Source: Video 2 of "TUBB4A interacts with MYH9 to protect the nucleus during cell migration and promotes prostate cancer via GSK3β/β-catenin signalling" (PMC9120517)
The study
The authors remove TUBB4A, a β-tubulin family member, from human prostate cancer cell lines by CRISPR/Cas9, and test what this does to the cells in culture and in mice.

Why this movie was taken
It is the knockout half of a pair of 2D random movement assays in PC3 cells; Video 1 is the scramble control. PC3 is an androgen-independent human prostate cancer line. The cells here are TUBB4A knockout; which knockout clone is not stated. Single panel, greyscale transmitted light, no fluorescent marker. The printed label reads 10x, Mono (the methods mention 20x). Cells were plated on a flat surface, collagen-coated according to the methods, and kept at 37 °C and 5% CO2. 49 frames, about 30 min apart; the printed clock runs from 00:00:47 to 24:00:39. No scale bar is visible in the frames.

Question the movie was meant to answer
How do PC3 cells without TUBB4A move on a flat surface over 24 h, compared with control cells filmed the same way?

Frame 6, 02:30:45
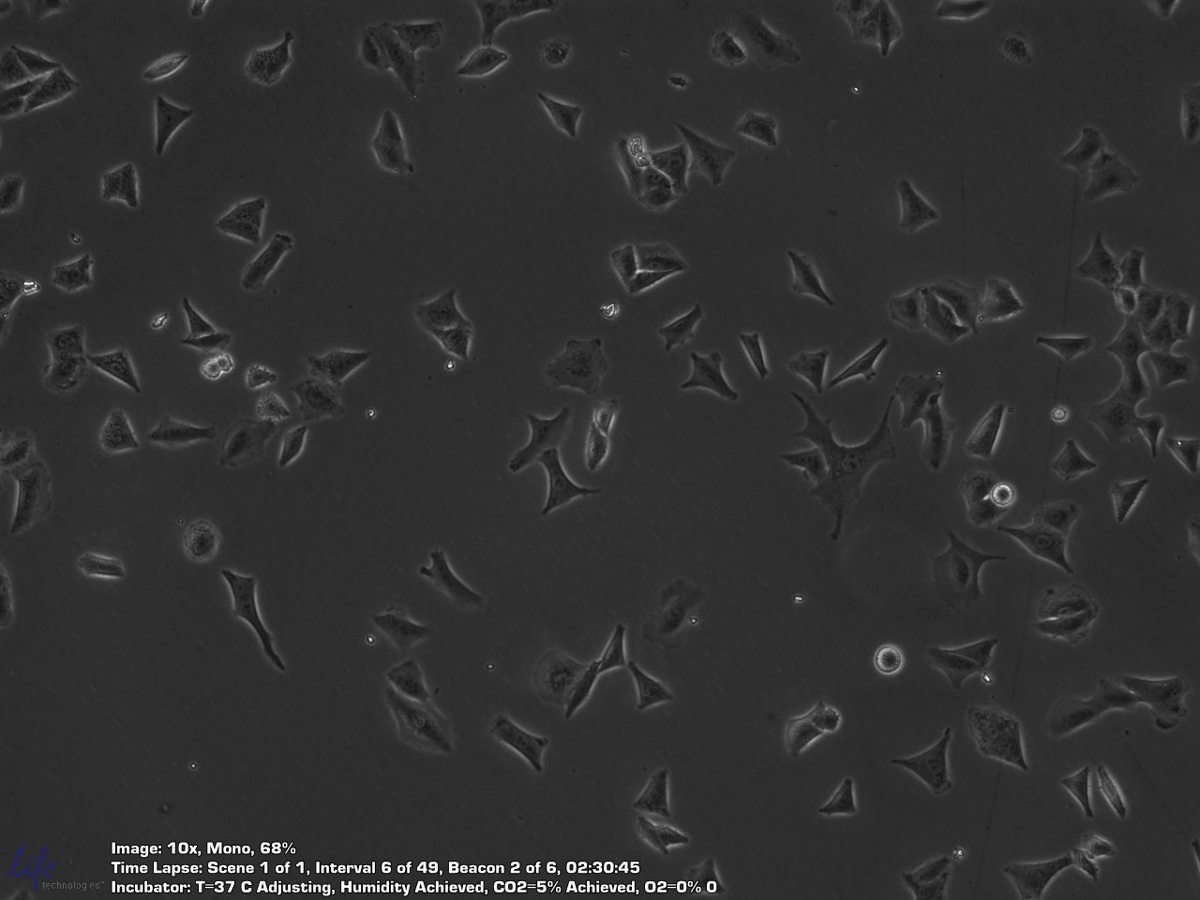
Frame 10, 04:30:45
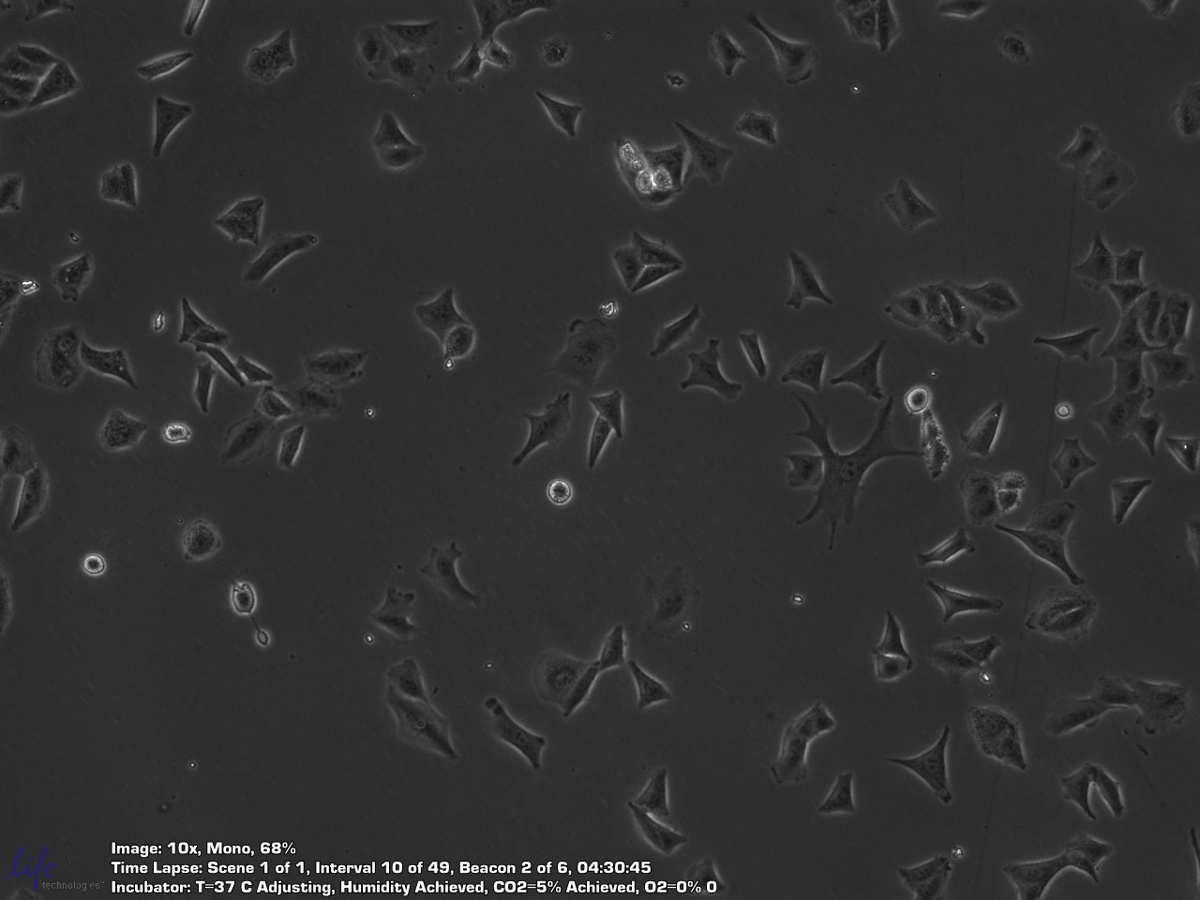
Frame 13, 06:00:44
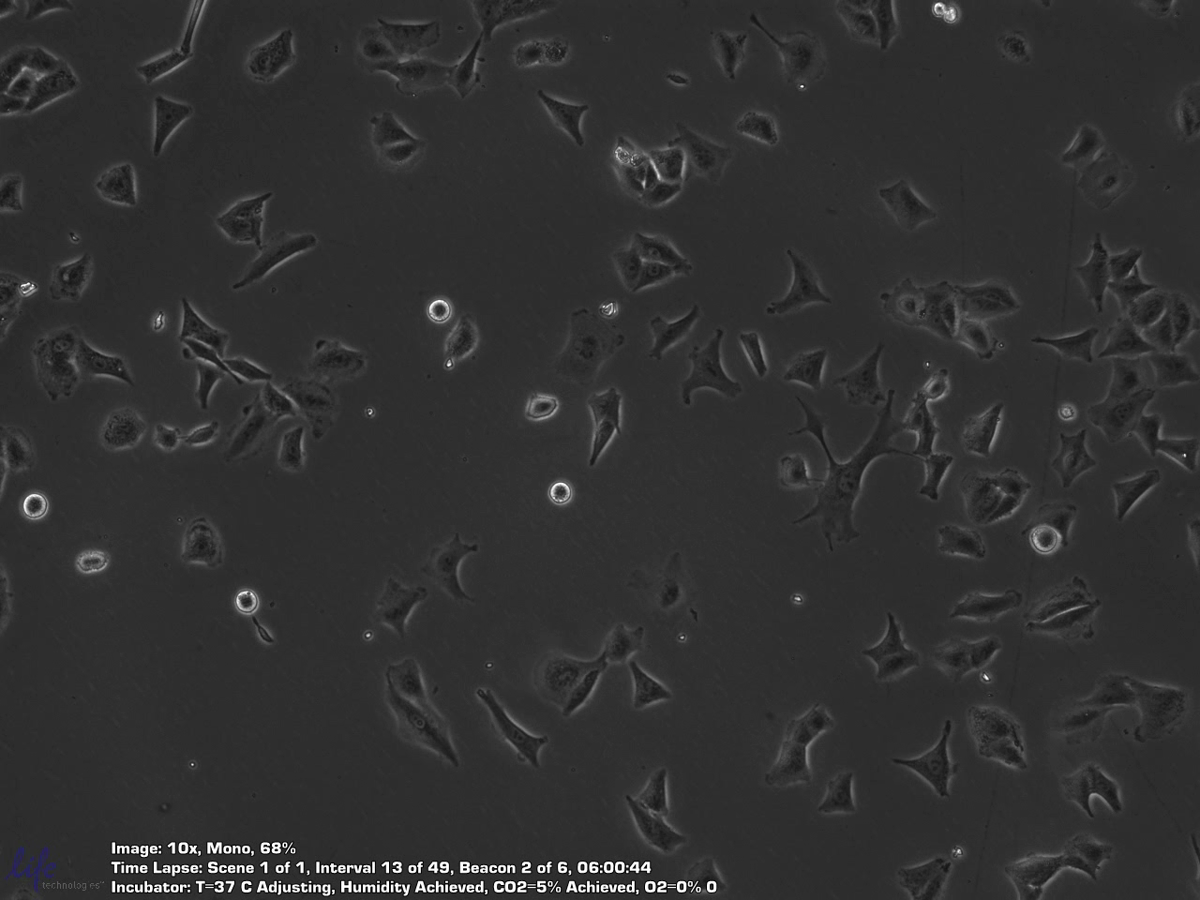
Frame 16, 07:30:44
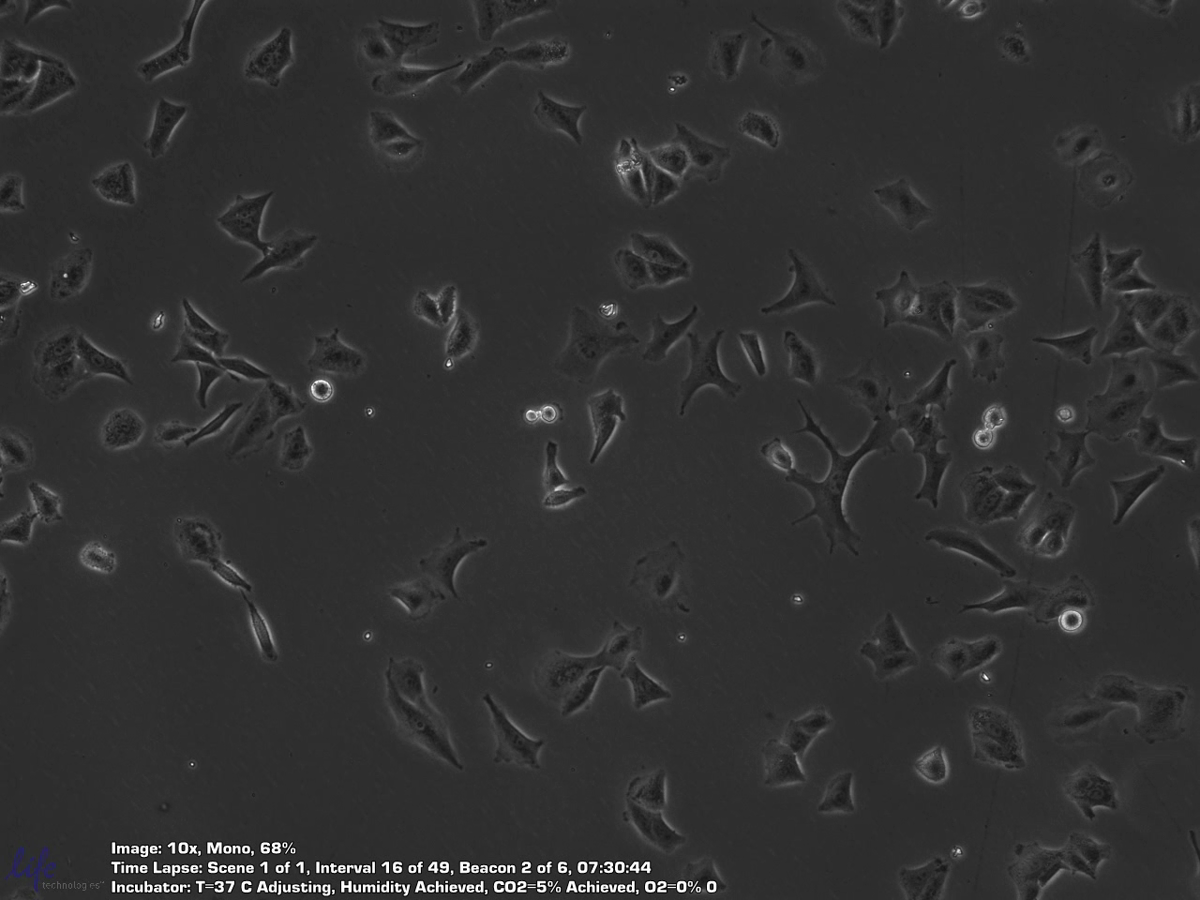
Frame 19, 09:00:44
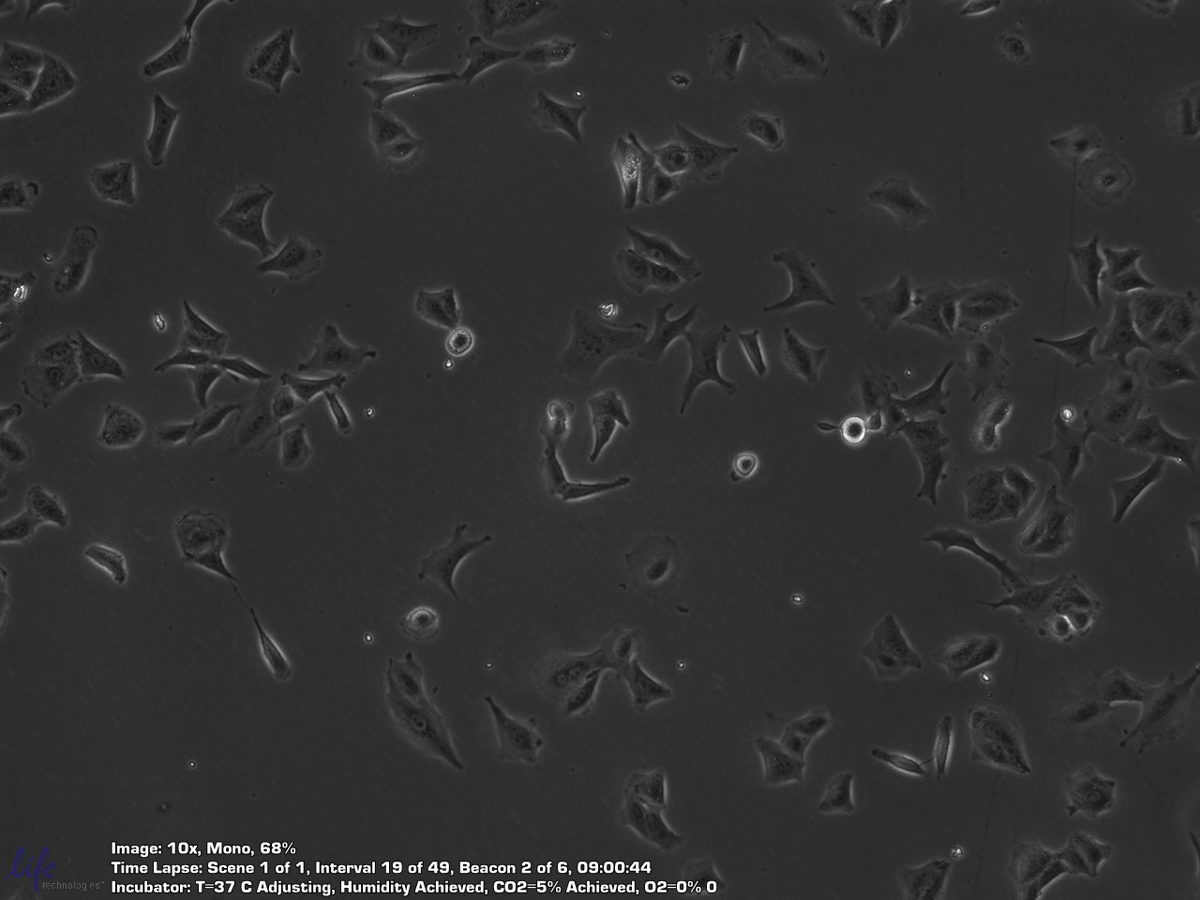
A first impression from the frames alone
A slow subset of mitoses: spheres persist at least 90 minutes before splitting. Seen: many cells round and split within about an hour, yet several smooth spheres stay undivided for at least 90 minutes and one for about two hours. My earlier search found six such knockout spheres and none that long in the control field. Established: unattached kinetochores or slow spindle assembly lengthen mitosis through the checkpoint. Inference: losing one β-tubulin could slow spindle assembly in some cells. One field per genotype, 30-minute sampling and unequal culture conditions are real alternatives.

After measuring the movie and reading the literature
Knockout cells stay round longer before dividing
In one film of prostate cancer cells lacking the tubulin TUBB4A, 9 of 47 scored dividing cells stayed round for three or more half-hourly frames before splitting, against 0 of 43 in the single matched control film; whether the missing tubulin is the cause is untested.

What could not be tested comes first: there is no rescue film, no second PC3 clone or field, and no chromosome marker. The cause and the step of mitosis affected are therefore open.

A dividing cell rounds up, builds its spindle and cleaves; time spent as a smooth sphere is a rough clock for mitosis. The first reader saw knockout spheres that seemed slow to split, and they are. The cell left of the giant cell is round in four frames (10-13) before two daughters appear; another is round in five (21-25).

I detected bright rings by one rule in knockout and control, shuffled 105 candidates, scored them unlabelled, then unblinded. Of 47 knockout mitoses, 24 were round in at least two frames and nine in at least three; of 43 control mitoses, four and none. Means are 55 and 33 min. A census without human scoring gives 4-7 long runs against 0. Clock spacing, incubator text and magnification label match, so unequal filming is unlikely, although wells may differ.

Several results cut against a simple genotype reading. The delay fades: eight of nine long mitoses start by frame 24, and the knockout mean falls from 2.11 to 1.45 frames while the control stays flat. A permanent lesion would not obviously fade, so a passing state after plating is a serious rival. In DU145, scored splits agree (6/11 vs 4/33), but the unscored census is mixed and at its loosest setting favours the control (12/59 vs 31/105). Some early knockout mitoses were missed: none is listed before frame 6, against seven in the control. One person scored, once.

The reader's title, a slow subset, is too narrow, since two-frame mitoses are also commoner (15/47 vs 4/43). Slow spindle assembly held by the checkpoint is plausible and untested. The nearest paper opened, on TUBB3 silencing, reports slower microtubule dynamics and more G2/M cells, so the kind of effect is known. For TUBB4A, melanoma work shows G2/M arrest for drugs only. The source paper's text, Figs 2, 3 and S3 give no mitotic timing.

About 22 extra minutes per division would hardly alter growth (inference), so this probably does not explain the published growth deficit. The deciding test is blind timing at 3-5 min with marked chromosomes in scramble, KO1, KO2 and rescue, in several fields, soon after plating and a day later. The difference between these two fields is firm; attributing it to TUBB4A is less likely than not.

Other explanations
1. Clone or well effect (about 0.28). For: one field, labelled KO1. Against: scored DU145 splits agree, but on 11 knockout cells and with a mixed census. Test needed: KO2 and rescue; no such film.
2. Transient plating or warm-up stress in the knockout well (about 0.22). For: 8 of 9 long mitoses start by frame 24; attachment of about 6 h before imaging in Methods. Against: control has the same clock spacing and status text and adjacent beacon number and no early excess. Test needed: film starting a day after plating.
3. Adhesion: earlier, fuller rounding without longer metaphase (about 0.1). For: long knockout spheres lie in emptier surroundings (local cover 0.34 vs 0.44 for 1-frame cells). Against: 2-frame knockout cells lie in denser surroundings (0.47), and control 1-frame cells at 0.38 split promptly. Test needed: chromosome marker.
4. DNA damage slowing mitosis indirectly. For: more gamma-H2AX/53BP1 in knockout cells migrating in 3D. Untested in this film; overlaps with the TUBB4A reading.
5. Sampling, scoring or detection artefact (<0.05). Against: unlabelled scoring plus census. For: early knockout events were missed and one person scored.
6. Dying or floating cells (<0.03): counted cells split; non-splitting motile round cells and debris were excluded in both films.

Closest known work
PMC7084453 (opened) is nearest: TUBB3 siRNA in A375 melanoma lowers microtubule dynamicity and raises G2/M (+53%) and polyploid cells. Same: losing one beta-tubulin isotype disturbs division. Different: isotype, cell type, flow cytometry, no timed divisions; it cites H460 cells with no G2/M change.
PMC10345940 (opened): TUBB4A knockdown in melanoma cuts growth and migration; G2/M arrest shown for dihydroartemisinin and nocodazole, not for knockdown in the passages read.
PMC9120517 (source, opened): slower growth, no mitosis data.
PMC7692294 (review, passages): passages read concern mainly tubulin modifications.
PMC5963844 (abstract only): Samp1 depletion lowers spindle tubulin and prolongs metaphase.
Left as new: directly timed longer rounding-to-cleavage in TUBB4A-knockout cells, in one field; I found none in 9 searches of titles and abstracts.

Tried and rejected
First detector run gave no output, redone. Duplicates, daughters, debris and motile round cells dropped. Giant-cell sphere (frames 19-21) left out because frame 20 may already hold two daughters. Control look-alikes followed: two motile round cells that do not split, one daughter after a 1-frame sphere. DU145 is weak: no printed clock (30 min taken from Methods), 96 small strips, one knockout 4-frame event already round at frame 1, and non-splitting round cells in both lines (control 2 plus one dying; knockout 2). Searches for PC3 mitotic timing and MYH9 loss gave nothing usable.

